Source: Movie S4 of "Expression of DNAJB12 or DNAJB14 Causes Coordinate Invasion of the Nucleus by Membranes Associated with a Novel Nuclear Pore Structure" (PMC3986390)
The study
DNAJB12 and DNAJB14 are transmembrane proteins of the endoplasmic reticulum (ER) that act as co-chaperones for Hsc70/Hsp70. The authors over-express them in cultured mammalian cells and use fluorescence and electron microscopy to examine the effects on cellular membranes.

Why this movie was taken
It is part of the live-cell imaging used to follow DNAJB12 and a nuclear membrane protein over time. CV1 monkey kidney cells were co-transfected with plasmids for DNAJB12 fused to mCherry (red) and lamin B receptor, an inner nuclear membrane protein, fused to eGFP (green); overlap appears yellow to orange. Imaging began 36 h after transfection, at 37°C, on a spinning-disc confocal microscope with a 60x objective, with one image every 15 min. Single panel, two-colour merge; 44 frames. No clock or scale bar is visible in the frames supplied.

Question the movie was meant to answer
Where are DNAJB12 and lamin B receptor in these cells, and how do the labelled structures change in shape and position over time, if at all?

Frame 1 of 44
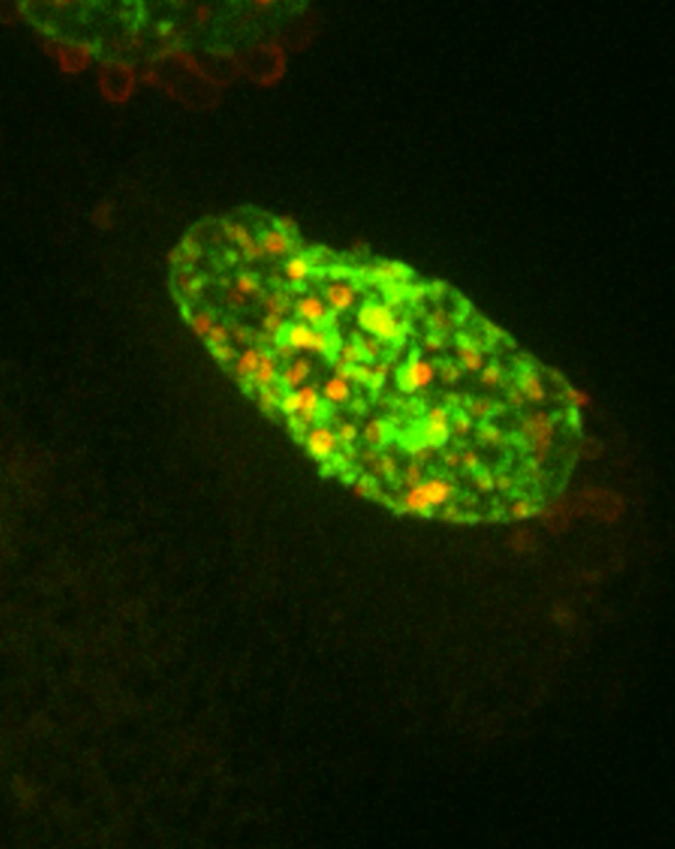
DNAJB12 is anchored in the ER membrane, with its J domain facing the cytosol (PMC3968126), where it recruits Hsc70/Hsp70 to help fold or dispose of membrane proteins. The ER is continuous with the outer nuclear membrane, which joins the inner one at nuclear pores. Newly made lamin B receptor (LBR) diffuses along this route and is retained at the inner membrane by binding lamin B and chromatin (PMC5617974). The experiment asks what excess DNAJB12 does to this shared membrane system, although over-expressed LBR can itself drive nuclear membrane folding and growth.

By 36 h after transfection the membranes are already remodelled. LBR traces the rim of the elongated nucleus but also fills a mottled meshwork and large patches across it, probably folded or stacked inner membrane, or nuclear surface seen face-on. DNAJB12 is concentrated in many round bodies within the nuclear outline, some with hollow centres, suggesting membrane-bounded structures rather than solid aggregates. About half of them already hold more LBR than their surroundings, so the two proteins probably share membrane there. Larger DNAJB12 rings with little LBR border the neighbouring nucleus on its cytoplasmic side, while the remaining cytoplasm is only faintly labelled. This flat view cannot show whether the bodies lie inside the nucleus, but other recordings from the study favour envelope projecting inward: side views of a HeLa cell (Movie S2) show such bodies just inside the LBR-marked rim, and an electron tomogram (Movie S1) shows a double-membrane body entering a nucleus at an atypical pore.

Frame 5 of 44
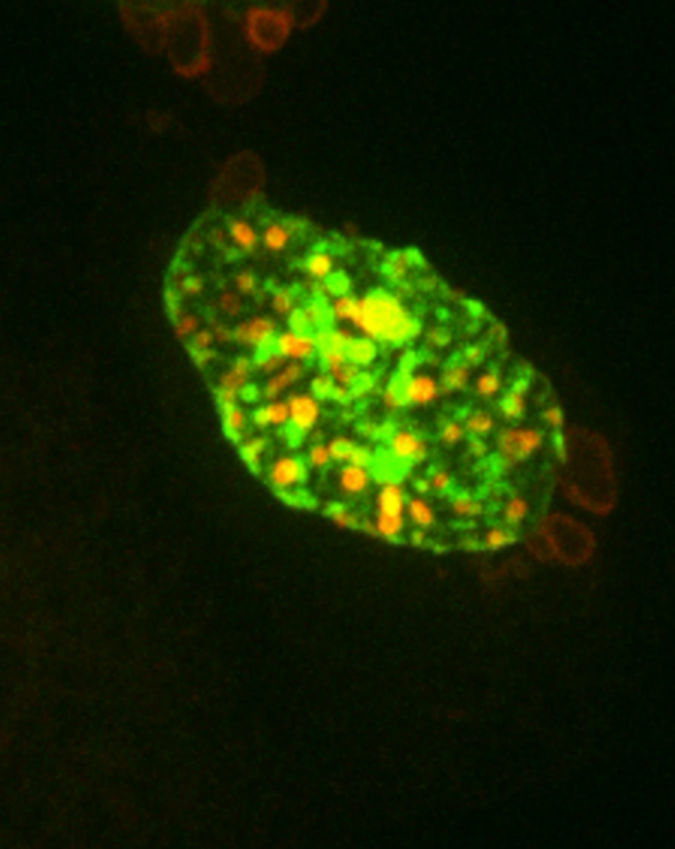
Over this hour the DNAJB12-rich membrane around the nucleus proves highly dynamic. Thin-walled lobes bulge from both nuclear poles, and some lengthen into stalked balloons within 30 to 45 minutes. One balloon is no longer visible by the end, while two rounded lobes occupy the opposite pole; the lost one could have retracted, detached or left the focus. The lobes carry little LBR, so they are probably outer nuclear membrane or connected ER, pulling away while lamin and chromatin binding holds LBR at the inner membrane.

Inside the outline, the bodies grow more than they move. Many DNAJB12 bodies persist from frame to frame while their average area rises by nearly half, and a cluster near the nuclear edge rearranges into a short column. LBR gathers into more compact, rounded patches, and the patch containing both proteins enlarges, consistent with membrane accumulating or coalescing there. The outline of the nucleus also becomes about a fifth larger, through spreading, rotation or a change of focus, so some of the apparent growth may reflect the part of the nucleus sampled.

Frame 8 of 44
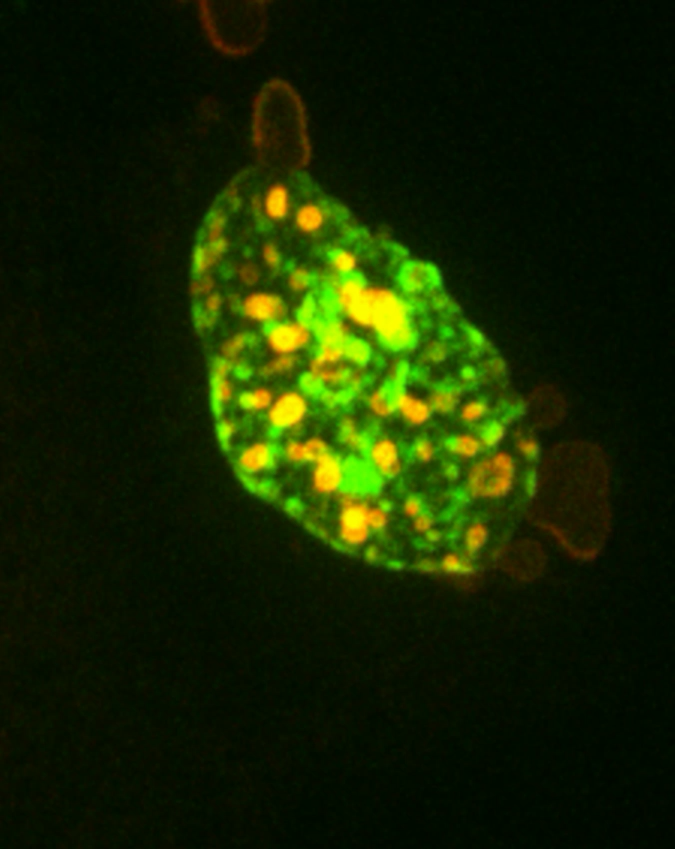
The nucleus turns within the cell and carries its remodelled membranes along. Most DNAJB12 bodies keep their neighbours through the turn, so they are probably anchored to the nucleus rather than drifting in cytoplasm above or below it, although deep surface invaginations would move the same way.

These bodies are also growing. Several become larger and brighter in both DNAJB12 and LBR, and the big mixed patch broadens as it joins an adjacent DNAJB12-rich body. Near one pole, a small cluster opens gradually into a wide ring, its interior containing some signal. Continued protein supply, membrane fusion or both could explain this; focus may contribute to the brightening.

Outside, the lobes behave individually. One lengthens steadily into a finger while staying attached at the turning pole, which supports membrane continuity with the nuclear envelope. At the other pole, one lobe swells, its neighbour shrinks, and a small new one appears. Membrane or lumenal fluid may be passing between them, but no connection is resolved.

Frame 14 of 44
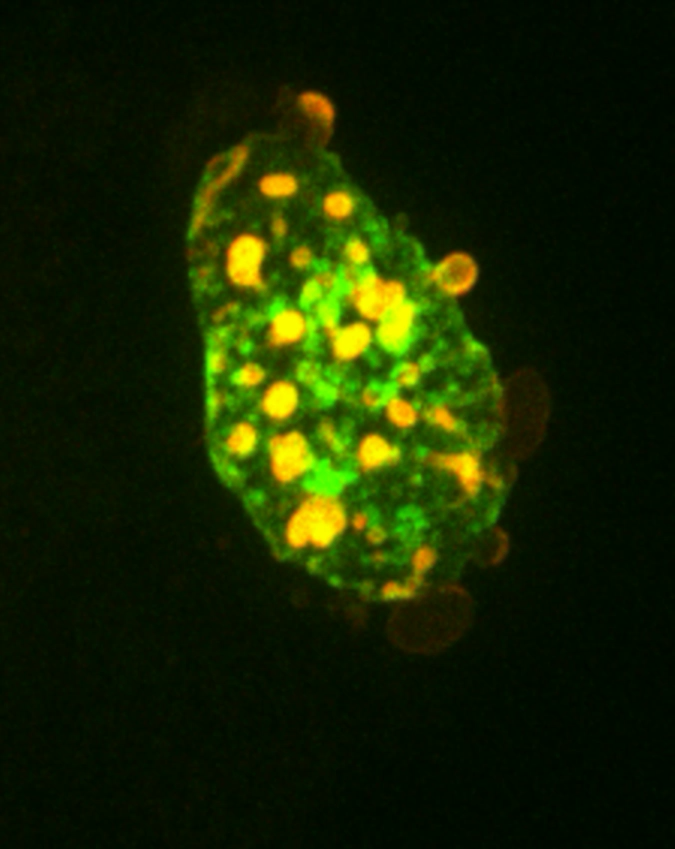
The bodies within the nuclear outline are consolidating into slightly fewer, larger ones. Their average area grows by nearly a third, and by the end they hold about half of the nuclear DNAJB12 signal, with LBR increasingly concentrated in them. Near the lower edge, a cluster grows into one broad, lobed body, and a row of small bodies gives way to its enlarging neighbour, consistent with membrane fusion or tight clustering. DNAJB12 spots along one side of the rim become a narrow loop. The earlier wide ring collapses into an angular patch reaching toward the rim, so opening was not its final state.

The outer lobes can be reversible. The polar finger shortens over about 45 minutes into a DNAJB12-dense cap, then bulges again. Before the cap re-expands, a faint DNAJB12 thread briefly runs outward from it into the cytoplasm, which hints that the finger had been linked to, or pulled toward, something farther out. The largest lobe disappears within one 15-minute interval, suggesting collapse or loss from focus, and smaller lobes appear near its place.

LBR now enters protrusions too. Its share rises in the finger's wall as the finger shortens, and an LBR-rich pocket at the nuclear edge bulges outward, gaining DNAJB12 and becoming a ring with both proteins. Inner membrane may be herniating, or LBR escaping its retention.

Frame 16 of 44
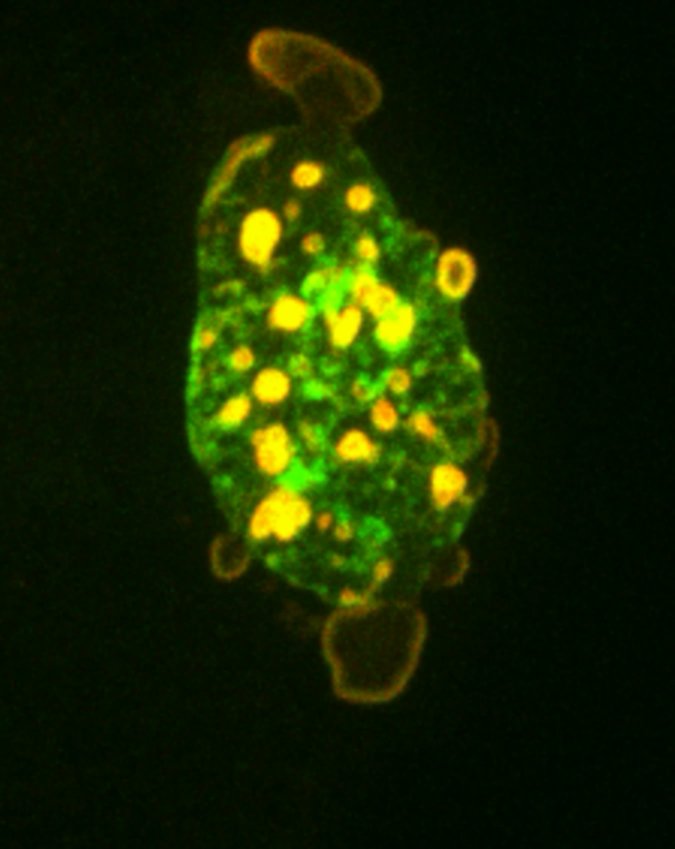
The outer lobes re-inflate while the bodies within the nuclear outline largely keep their arrangement. Over 30 minutes the compact polar cap expands into a large balloon, its dense DNAJB12 patch carried outward at the tip and thinning as the wall lengthens. Stored or folded membrane is probably being spread as fluid enters the lumen, which fits this speed better than new synthesis alone. A faint line across the balloon may be a fold or a wall between two joined lobes.

The opposite polar lobe enlarges too, a small one appears nearby, and the lateral lobe flattens. Fluid or membrane could be redistributing, but a focus shift could contribute. The signal of both proteins outside the nuclear outline more than doubles, so LBR is moving out along with DNAJB12 rather than staying behind. LBR retention at the inner membrane is therefore leaky, probably because it is over-expressed.

Near the nuclear edge, a branched DNAJB12 body draws in its arms and rounds up, as if fluid or under membrane tension. The protruding two-protein ring persists, with a clearer hollow centre.

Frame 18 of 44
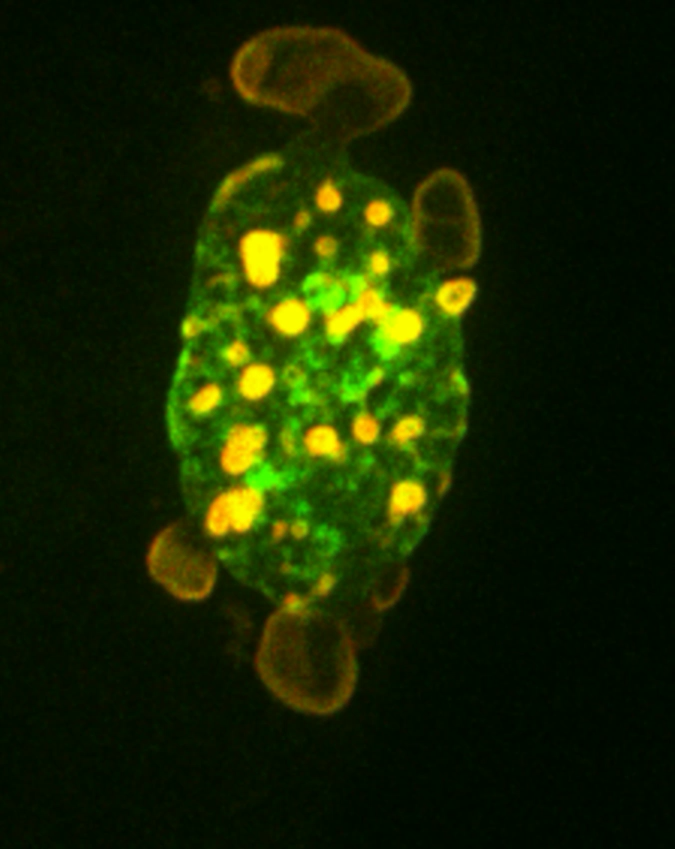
The envelope keeps ballooning, now at several separate sites. Beside the two-protein ring, a faint arc at the nuclear edge becomes a small bleb within 15 minutes and a tall, thin-walled lobe by 30, while the lobe on the opposite lower flank also swells. Because these walls carry LBR as well as DNAJB12, they cannot be assigned to the outer membrane alone. Inflation this fast again points to fluid entering a lumen and membrane flowing in from connected ER or envelope. The ring shrinks and its hollow centre narrows as its neighbour expands, and the lower lateral lobes flatten. Contents may be shifting between lobes, but no channel is resolved and tilt could contribute.

The large polar balloon briefly indents into two lobes close to the earlier faint line, then broadens again on its narrow neck. This favours a deep fold or two joined lobes over a superficial crease.

Within the nuclear outline, the bodies mostly hold their positions. Near the central LBR patches, neighbouring DNAJB12-rich bodies draw into a tighter, angled chain, without clear evidence of fusion.

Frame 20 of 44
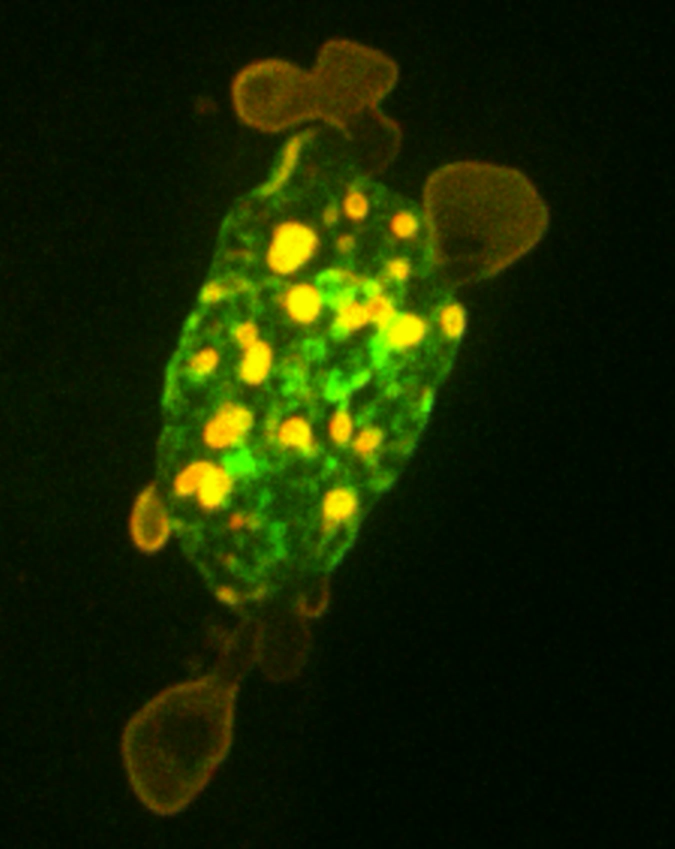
The outer lobes are now being pulled as well as inflated. Within 15 minutes the lower polar balloon stretches into a club on a long neck, and by 30 its far end fills into a pear while the neck thins. Swelling alone would not carry a lobe so far from the nucleus, so motors, cytoskeleton or cytoplasmic flow probably tug on membrane still tethered to the envelope. The lobe beside the two-protein ring keeps expanding, while that ring flattens against the nuclear edge and the lower lateral lobe shrinks and brightens, as if its membrane is being packed together. The upper balloon pinches at a deep waist, again favouring joined lobes.

The nucleus continues its slow turn and narrows a little, carrying its bodies along. One small DNAJB12 body comes to touch a larger neighbour, but the lower cluster resolves into two adjoining bodies, so its earlier consolidation was at least partly tight clustering rather than complete fusion.

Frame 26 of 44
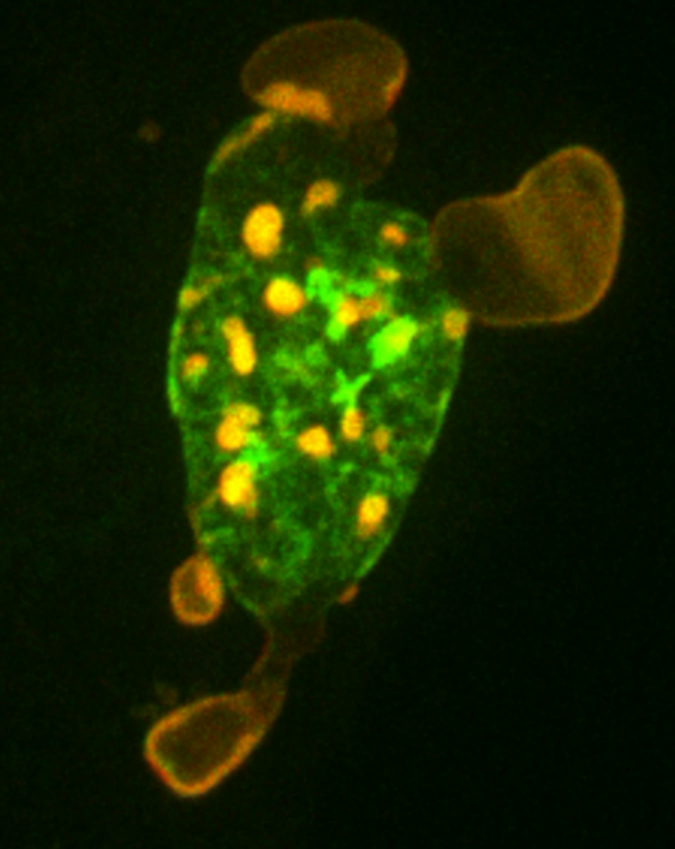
DNAJB12 and LBR are moving from the nuclear outline into the outer lobes. Over these 90 minutes DNAJB12 signal within the outline falls by about a sixth while that outside rises by more than half, and LBR shifts the same way to a smaller degree. The sum of the two regions changes by less than 5%, which fits membrane flowing outward better than bleaching alone.

The lobes follow opposite courses, which argues against uniform swelling. Beside the flattened two-protein ring, the lateral lobe expands into the largest one. Its brighter outer region, sharply bounded from the dimmer part near the nucleus, could be membrane seen face-on or an overlapping lobe. The lower polar balloon stays long for about 45 minutes, then shortens and narrows while its rim becomes thicker and richer in DNAJB12, as expected if fluid leaves and membrane folds or packs together. It remains tethered. The upper balloon opens into one chamber within 15 minutes, so its waist was probably a deep fold rather than a lasting wall. Dense membrane then gathers at its nuclear side.

Within the nuclear outline, the lower pair compacts again and another pair forms a short rod. The two large upper bodies touch, then separate, so contact need not mean fusion. The large mixed patch loses DNAJB12 but keeps LBR, so its DNAJB12-rich body dispersed, emptied or left the focus.

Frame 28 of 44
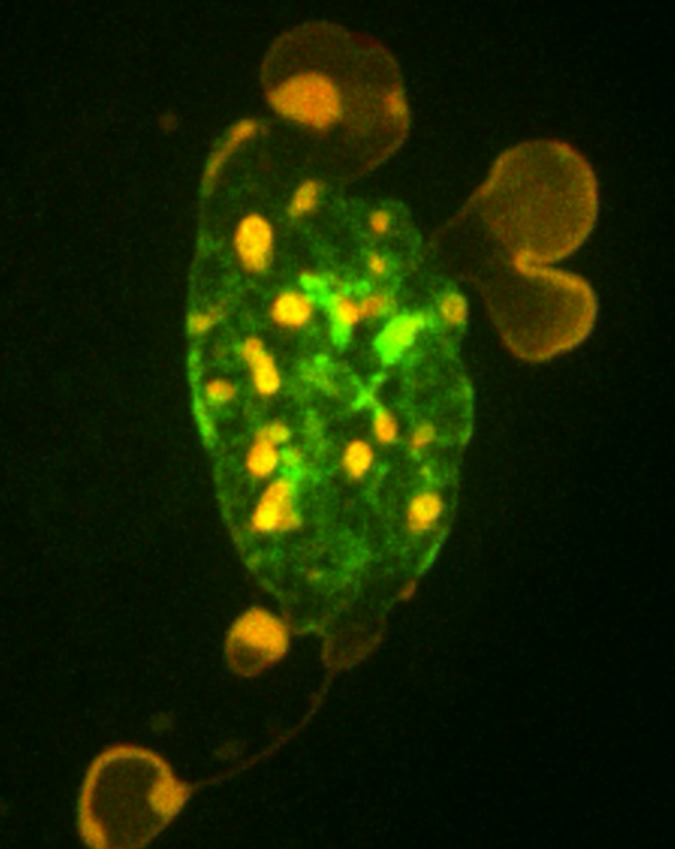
The lower polar balloon is being drawn away from the nucleus. Within 15 minutes its broad neck collapses to a thread, which lengthens and bows over the next 15, leaving a small bleb at the nuclear pole. A pulled membrane typically narrows into a tube like this, which strengthens the case for motors, cytoskeleton or flow tugging on it. The thread still connects the two, but probably lets little lumenal fluid through. DNAJB12-rich membrane thickens where it joins the balloon.

The lateral lobe folds inward from its far side, a shallow notch becoming a deep cleft while its attachment to the nucleus narrows. Fluid loss leaving slack membrane, or pressure from an unlabelled structure, could do this. Dense membrane also fills about half of the small lower lobe and rounds up inside the upper balloon, suggesting packed or stacked sheets.

Within the nuclear outline, the bodies and the cross-shaped LBR fold keep their arrangement, so remodelling is fastest in the tethered outer membrane.

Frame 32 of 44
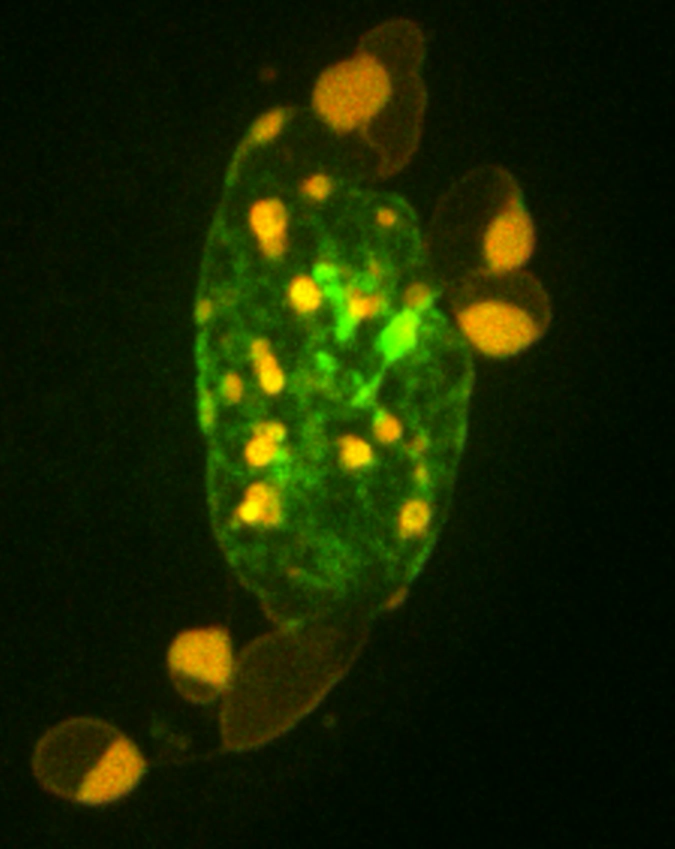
Both proteins are gathering into compact, sharply bounded domains inside the outer lobes. In the lateral lobe, the thick lining of the cleft thins over 30 minutes as dense material collects in each half, then rounds into two lens-shaped masses while the lobe shrinks and its halves close together. The tethered balloon's thick rim likewise becomes one flat-faced cap, leaving a thin wall elsewhere. This behaves like a cohesive phase pulling together to reduce its boundary, perhaps stacked or convoluted membrane held by contacts between proteins; fluorescence cannot resolve its architecture. The lateral lobe's brighter outer region was therefore probably this material spread out, rather than simply membrane seen face-on.

Around the upper balloon's growing mass, the thin-walled part collapses. The polar bleb instead inflates into a sac pointing along the still-visible thread, suggesting fluid entry plus pulling.

Within the nuclear outline, most bodies hold position, while the LBR cross simplifies into a strand leading from the large patch.

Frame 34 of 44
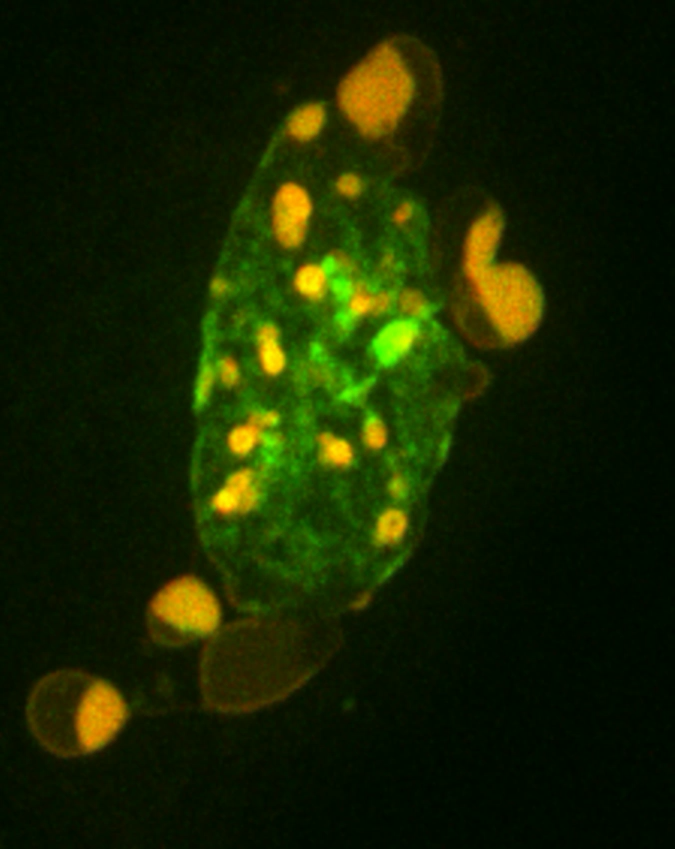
The dense domains behave as one cohesive material. In the lateral lobe, the upper mass tapers toward its neighbour over the first 15 minutes, and by 30 the two are joined in a bent body containing both proteins. This fits membrane stacks that flow slowly and stick together, although rotation could make overlapping masses look continuous. The body has not rounded up, so any fusion is recent or the material is stiff. Its halves had belonged to one cleft lobe, so they may never have been fully separate.

In the upper balloon the mass broadens as the crumpled thin wall smooths around it, and a rim patch at the same nuclear pole rounds into a compact body. Below the lateral lobe, a faint new DNAJB12-lined bleb emerges, showing that the outer membrane can still start new protrusions.

At the lower pole, the sac shortens and widens while the balloon stays tethered, suggesting that pulling has eased. Inside the nuclear outline, one stacked pair smooths into an oblong body, but most others hold position.

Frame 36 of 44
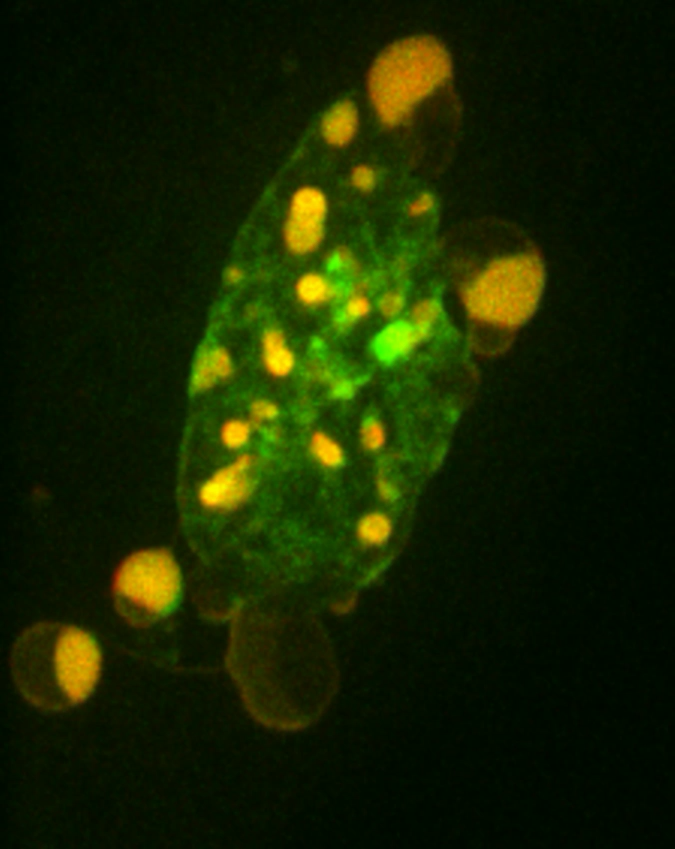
The joined DNAJB12/LBR domain in the lateral lobe now rounds up, so the material is less stiff than I suggested. Its bent shape fills into a broad oval within 15 minutes and becomes one compact body by 30, with thin-walled chambers on either side. This supports coalescence of a slow-flowing, cohesive material, probably stacked or convoluted membrane, although rotation may contribute. In the upper balloon, the dense mass likewise shifts into a broad cap with a tapering tail.

At the lower pole, the sac lengthens away from the nucleus and no longer points along the thread, which bows and joins its side. Lumenal filling therefore explains the sac's growth better than pulling through this thread. A new bleb beside it shows that the outer membrane is still yielding.

The nucleus tilts, carrying its bodies along; two neighbours at one edge become a single mixed patch, while the LBR strand shortens. Opposed DNAJB12 and LBR fringes on the small lower lobe probably reflect movement between exposures, not protein sorting.

